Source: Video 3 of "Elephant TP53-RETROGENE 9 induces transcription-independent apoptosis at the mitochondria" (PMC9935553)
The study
The authors express p53-R9, a naturally shortened elephant p53 protein, in human cancer cells and test what it does there and how. Most work uses U2OS osteosarcoma cells with their own TP53 knocked out, including a line in which mCherry-tagged p53-R9 is switched on by doxycycline.

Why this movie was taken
To follow p53-R9 in living cells over time together with a mitochondrial label. It is the composite of two single-channel movies from an Incucyte live-cell imager: mCherry-tagged p53-R9 (red) and MitoTracker Green (green, mitochondria). Where both signals coincide the colour is orange to yellow. Single panel. The printed clock runs from 0d 0h 0m to 1d 19h 0m, roughly one frame per hour judging from the frame count. No scale bar is given. The cells are probably the TP53-knockout U2OS cells, but the movie legend does not name the line or say what time zero is.

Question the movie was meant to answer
How is the p53-R9 signal distributed relative to the mitochondrial signal, and how do the signals and the cells change, if at all, over time?

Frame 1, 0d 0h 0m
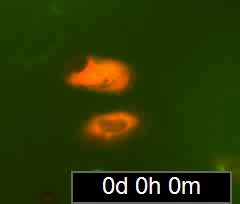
Full-length p53 kills damaged cells by two routes: in the nucleus it switches on death genes, and at mitochondria it can engage BCL-2 family proteins so that BAX and BAK permeabilise the outer membrane, releasing cytochrome c and activating caspases. Elephant TP53 retrogene proteins lack residues needed for nuclear localisation, tetramerisation and DNA binding, so they are poor candidates for conventional transcription factors (PMC5061548). These cells, probably without p53 of their own, therefore test whether the short protein acts outside the nucleus. MitoTracker Green marks mitochondria and reports their mass and position more than their membrane potential.

At the start of the clock, two cells already contain abundant mCherry-p53-R9, so its expression began before filming. In the lower cell the protein forms a ring around a dimmer centre, most likely cytoplasm around a nucleus that largely excludes it. The upper cell holds nearly twice as much and is filled almost throughout, perhaps because it is thicker; a sharp notch indents one side. MitoTracker is weak in both. In the upper cell it peaks in the thick middle and fades almost to background in the pointed corner, where p53-R9 stays intense, so the two only partly coincide. In the lower cell it is so faint that mCherry spill-over could contribute. Neither cell shows clear blebbing yet. A third body carrying both labels, with stronger MitoTracker, lies partly hidden at the field's edge.

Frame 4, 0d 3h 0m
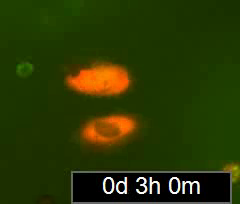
The lower cell keeps accumulating p53-R9 without obvious collapse: its total signal rises by roughly a fifth in three hours, so synthesis outpaces loss. The upper cell changes little, but its signal is already near the top of the range. Overlap with the mitochondrial label has not yet led to visible death. In the lower cell the probable nucleus remains dim and becomes better outlined, shifting off-centre as the cytoplasm thickens toward one end. This strengthens the reading that p53-R9 is largely cytoplasmic. A freely diffusing fusion this small might slowly leak into the nucleus, so continued exclusion hints at cytoplasmic tethering, perhaps to mitochondria, although active nuclear export could do the same.

The upper cell pulls in its pointed corner, briefly re-extends it, then smooths toward an oval as the notch becomes shallower. That could be ordinary edge remodelling by the actin cortex or early loss of adhesion; it shows no blebs to favour apoptosis.

A small, ring-like MitoTracker-positive body without evident p53-R9 appears nearby by 2 h. It is much smaller than either cell and is probably a drifting fragment; neither cell is seen to shed it.

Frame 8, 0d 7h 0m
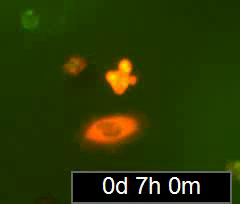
The upper cell dies, most likely by apoptosis. It stays broad and almost smooth through 6 h, showing only a small nub on its lower edge, then within the next hour shrinks into a tight cluster of rounded lobes covering about 40% of its former area. In apoptosis generally, caspases cleave ROCK1, and the resulting actomyosin contraction drives forceful contraction and blebbing (PMC8087448); mitotic rounding would give a smooth sphere. The lobes retain p53-R9 and MitoTracker, arguing against early membrane rupture. MitoTracker brightens about fourfold, mostly as expected from packing into less volume. The p53-R9 signal is clipped, so the brighter overlap cannot show new recruitment to mitochondria.

A faint body rich in p53-R9, with barely detectable MitoTracker, appears beside the retracting corner at 5 h and is left behind as the cell contracts. Its balance resembles that of the intact cells, so it may be shed cytoplasm; debris that settled there is possible.

The lower cell keeps its shape and dim nucleus while its p53-R9 rises further. Death is therefore asynchronous. The cell that dies first held at least 1.4 times as much p53-R9, which fits a dose effect, but differing BCL-2 family balances could also explain it. Without caspase or cytochrome c reporters, BAX/BAK involvement remains inferred.

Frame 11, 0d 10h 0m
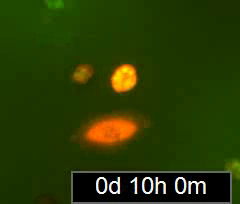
The upper cell has passed from active blebbing to an arrested corpse. Its lobes are drawn into one compact oval by 8 h, and that outline then barely changes through 10 h. Blebbing needs ATP-driven actomyosin, so the stillness probably means its energy supply or contractile machinery has failed. The lobes have not separated into apoptotic bodies. The cell keeps both labels for at least three hours after collapse, so its membrane has probably not ruptured, unless p53-R9 is aggregated or bound inside. The brightest patches carry both signals, which could be clumped mitochondria with p53-R9 or simply thicker regions.

The lower cell now changes too: its nuclear zone, distinct at 8 h, shrinks and fills with signal by 9 h and is barely discernible at 10 h. The cell's outline contracts by about an eighth between 8 and 9 h, and MitoTracker also brightens over the nuclear zone. Mitochondria cannot enter an intact nucleus, so cytoplasm thickening above and below it, or a focus change, explains both labels better than selective entry of p53-R9. The cell shows no blebs, so death is not established.

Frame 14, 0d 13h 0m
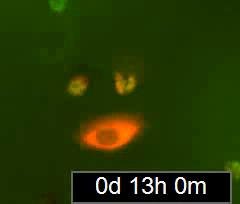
The upper cell now loses its membrane integrity, probably by secondary necrosis, the usual fate of an apoptotic corpse that no phagocyte clears. Between 10 and 11 h its compact body gives way to a diffuse balloon on one side and a forked remnant. The balloon carries p53-R9 with almost no MitoTracker and fades almost completely by 13 h, as expected if soluble protein escapes through a leaking or ruptured membrane. NINJ1 can permeabilise membranes in secondary necrosis (PMC10657445); gasdermin E is disputed (PMC12697764). Neither is tested here.

The balloon shows that some p53-R9 was not held on mitochondria. The cell also loses about two-thirds of its MitoTracker signal by 12 h, much as it loses p53-R9, so rupture is not a clean separation of soluble protein from mitochondria: unbound dye or mitochondrial fragments may escape, or the flattened remnant may simply look dimmer. The p53-R9 that stays could be bound to mitochondria, aggregated or trapped in lobes. The small neighbouring body gains MitoTracker while its p53-R9 stays nearly level, suggesting continued dye uptake.

The lower cell's nuclear zone reappears at 11 h, fills in both labels at 12 h and is sharply dim at 13 h as the cell spreads. This reversal fits changing cytoplasmic thickness or focus. The cell remains intact.

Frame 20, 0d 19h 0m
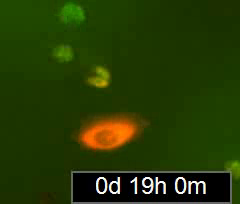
The dead cell's forked remnant is now loose, cohesive debris: from 15 h it turns through roughly three-quarters of a circle and moves toward the other bodies while its lobes stay joined. Medium currents probably carry it, since no cell is seen pulling it. After a slow fall to 16 h its p53-R9 stays level to 19 h, which strengthens the case for a bound, aggregated or sealed-in fraction. Its balance still drifts toward MitoTracker because MitoTracker itself brightens by about a fifth, so this drift is not further p53-R9 loss; dead material is probably still taking up dye.

The small neighbouring body loses about two-thirds of its p53-R9 between 15 and 16 h while keeping most of its MitoTracker. Its membrane may have ruptured and released soluble protein, unless a different fragment drifted into its place. MitoTracker Green reacts with mitochondrial protein thiols, so its persistence does not mean these mitochondria still work. The mainly MitoTracker-positive body now fully back in view is probably the ring-like one that had drifted to the field's edge.

The surviving cell remains intact, with abundant p53-R9 and a dim nucleus that blurs briefly at 16 h. High p53-R9 has therefore not forced rapid death here.

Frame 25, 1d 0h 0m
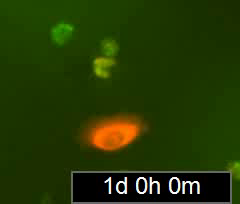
The surviving cell holds its spindle shape and p53-R9-poor nucleus through 23 h, then within an hour pulls in one tapered end and shortens, leaving a faint p53-R9 haze where that end had been. Its nuclear zone becomes smaller and less distinct, probably because the same cytoplasm now piles up around and over the nucleus. This could be the start of adhesion loss and death, but ordinary detachment of a trailing end looks the same, and the similar nuclear blurring near 10 h reversed. The margin stays smooth, without blebs, so apoptosis is not shown.

The dead cell's remnant drifts against the small neighbouring body by 22 h, and the two then turn together. They probably stick, perhaps through exposed membrane or released chromatin, and no cell is seen engulfing them. The remnant's p53-R9 falls by no more than about a tenth, so its residual pool is well retained. MitoTracker brightens again in the remnant and slightly in the surviving cell, so much of the apparent shift toward MitoTracker reflects added dye rather than p53-R9 leakage.

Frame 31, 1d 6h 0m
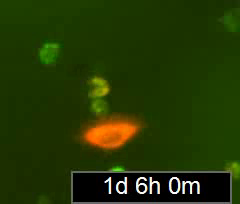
The surviving cell recovers from its retraction: within about an hour it has largely re-extended the rounded end into a taper, its p53-R9-poor nuclear zone becomes clear again, and it then holds its spindle shape with only small adjustments. The shortening at 1d 0h was therefore more likely reversible adhesion and actomyosin remodelling than the start of death. Thirty hours into the clock it still holds abundant p53-R9, which again argues that a high level of the protein is not enough on its own to kill quickly. The nucleus blurs somewhat by 6 h, as it has before without consequence.

The dead cell's remnant and the small body turn together through about half a circle and drift to the survivor's edge, so they are physically stuck. Contact is not established and no engulfment is seen. The remnant's p53-R9 stays level, as it largely has since the first day's 16 h, suggesting that what remains is the bound, aggregated or sealed-in pool. More MitoTracker-rich bodies appear nearby, of unknown origin.

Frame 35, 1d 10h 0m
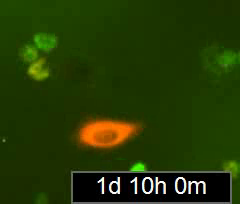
The surviving cell stays alive and attached through 34 h, keeping abundant p53-R9 while making only small edge adjustments: one end draws out into a finer taper as the other stays blunt. Its p53-R9-poor nucleus, blurred at 6 to 8 h, is sharply outlined again by 10 h, so the protein is still kept largely in the cytoplasm. The same evidence cannot separate mitochondrial binding from cytosolic retention.

The dead cell's remnant and its stuck partner leave the survivor's edge within an hour, so any contact was brief or only apparent, with no sign of uptake. They meet a MitoTracker-rich body by about 8 h and the three then turn together, which suggests dead material aggregating through sticky surfaces.

Near the survivor, an intensely MitoTracker-positive, partly hidden body carries almost no p53-R9. It may be a rounded non-expressing cell or a corpse. Its lack of mCherry signal argues against MitoTracker bleed-through creating the survivor's p53-R9 signal.

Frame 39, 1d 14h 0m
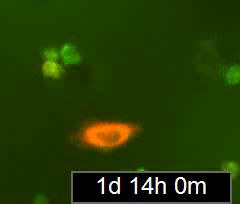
The surviving cell is still alive and attached at 38 h, but its p53-R9 begins to decline: the total signal falls by about 15% from 34 h while MitoTracker holds steady. Slower synthesis, faster turnover or bleaching could do this; the dead remnant dims by less than a tenth, so bleaching alone may not explain it. The cell also remodels both ends. Its blunt end, unchanged until about 13 h, draws out into a faint, thin process as the main body narrows slightly around the nucleus. Ordinary spreading, or partial retraction that leaves a thin trailing sheet, would both do this, and neither implies death without blebs or rounding. The nuclear zone stays p53-R9-poor inside a bright cytoplasmic ring, so the protein's distribution is essentially unchanged.

The three dead bodies turn about an eighth of a circle by 11 h and then mostly drift together, still joined. The remnant's notch fills by 14 h, probably because it tumbles, and its balance shifts further toward MitoTracker. Its p53-R9 is nearly level, so the shift comes mainly from stronger MitoTracker, through more dye or through the small body now overlapping it, rather than from substantial new p53-R9 loss.

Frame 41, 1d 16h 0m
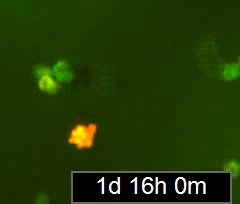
The second cell now dies too, most likely by apoptosis. It is still a smooth spindle with a sharply p53-R9-poor nucleus at 15 h, then by 16 h has shrunk into a knobbly cluster of lobes, lying toward the end that had sent out the thin process. That end probably held its adhesions longest. The first cell collapsed equally abruptly about 33 h earlier. Such variable delay before a fast, all-or-none collapse is typical when cells cross the BAX/BAK threshold at different times, though p53-R9 as the trigger remains unproven without a non-expressing control.

MitoTracker signal is strongest in the core, while several outer lobes are relatively richer in p53-R9. Mitochondria may have packed centrally as cytosol squeezed into blebs, implying that some p53-R9 is not mitochondrial, although saturated mCherry could exaggerate this pattern. Both labels remain inside, so the membrane probably has not ruptured. The nuclear zone is no longer distinguishable, but this does not show nuclear fragmentation.

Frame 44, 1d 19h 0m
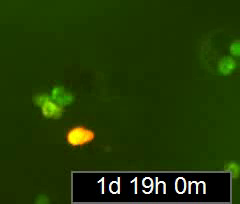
The second cell finishes the same sequence as the first: blebbing gives way to a compact corpse. Its lobes are drawn in by 17 h, leaving a rounded core rich in both labels and one p53-R9-rich lobe, and by 19 h a last small point has gone and the cell is a smooth pear. Contraction probably continued until ATP or the actomyosin machinery failed. The lobe's relative lack of MitoTracker at 17 h supports a p53-R9 pool outside mitochondria. By 19 h the labels overlap more, probably through compaction or tumbling rather than new binding. Both persist, with no balloon, so the membrane has probably not ruptured; the first cell ruptured three to four hours after collapsing, just beyond where this film ends.

The older debris drifts toward the new corpse, still joined, without visible contact. A faint body appears beside the corpse at 18 h and moves away; its origin is unclear.

Both p53-R9-rich cells thus died, asynchronously. The overlap is compatible with mitochondrial p53-R9 but cannot prove it caused death.

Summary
P53 can kill through nuclear transcription or by promoting BAX/BAK pore formation at mitochondria, which releases cytochrome c and activates caspases. Elephant retrogene proteins lack nuclear localisation and tetramerisation regions (PMC5061548), so the mitochondrial route is the more plausible one. Two cells start with abundant p53-R9 and weak MitoTracker that partly overlaps it; a p53-R9-poor nucleus is clear only in the lower cell, whose p53-R9 rises by about half in seven hours. The upper cell stays smooth to 6 h, collapses into lobes by 7 h and is a compact corpse by 8 h. Between 10 and 11 h it probably ruptures: a p53-R9-rich balloon appears and fades by 13 h, and both labels drop by about two-thirds. The remnant's p53-R9 then changes slowly while MitoTracker rises. The lower cell blurs and regains its nuclear outline, retracts at 24 h and recovers, loses some p53-R9 after 1d 10h, and remains attached until 1d 15h. It collapses by 1d 16h and is compact, retaining both labels, at 1d 19h. Both deaths look apoptotic, but no caspase, cytochrome c or BAX/BAK reporter confirms this.

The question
The movie answers partly. p53-R9 is mainly cytoplasmic, best shown by the p53-R9-poor nucleus at 3 h and 1d 15h, and overlaps MitoTracker at cell scale. The overlap is incomplete: the upper cell's corner (0 h) and the rupture balloon (11 h) hold p53-R9 with little MitoTracker. The study's confocal stack of one p53-R9 cell likewise shows broad overlap plus a p53-R9-only margin. Individual mitochondria are unresolved here, so binding cannot be separated from cytosolic protein. Over time the answer is clearer: both expressing cells shrink and lobulate (6–7 h; 1d 15–16h), concentrating MitoTracker three- to fourfold. Compaction explains most of that, and mCherry is clipped, so it does not show recruitment. MitoTracker also builds up in the survivor and debris, so a shift toward it need not mean p53-R9 loss. Two cells without a non-expressing control cannot establish that p53-R9 caused death.

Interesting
First, rupture separates p53-R9 into a quickly lost pool and one retained for over a day (10 h onward). The retained protein could be mitochondrial, aggregated or sealed in lobes; because MitoTracker falls too, retention alone does not favour mitochondria. I am moderately confident of two pools, but not of their identity. Digitonin permeabilisation during imaging, with a free-mCherry control and mitochondrial fractionation, would test this.

Second, the cells collapse about 33 h apart, each within one frame interval. The first to die held at least 1.4 times as much p53-R9, so dose may matter; yet the second survived more than a day at a high level and died as its signal was falling. BCL-2 family balance may also set the delay. The asynchrony is certain; the cause is a guess from two cells. Tracking many cells for unclipped p53-R9 level and caspase activity, with BCL-2/BCL-XL inhibitors or BAX/BAK knockout, would test it.

Third, MitoTracker-rich bodies with little p53-R9 accumulate and some stick to the remnant. At least one appears to be p53-R9-positive material that lost about two-thirds of its protein in an hour (15–16 h); others could be dead non-expressing cells, which would suggest dye or light toxicity. I am unsure of the mix. Uninduced and unstained controls with a membrane-impermeant DNA dye, filmed over a wider field, would distinguish these.

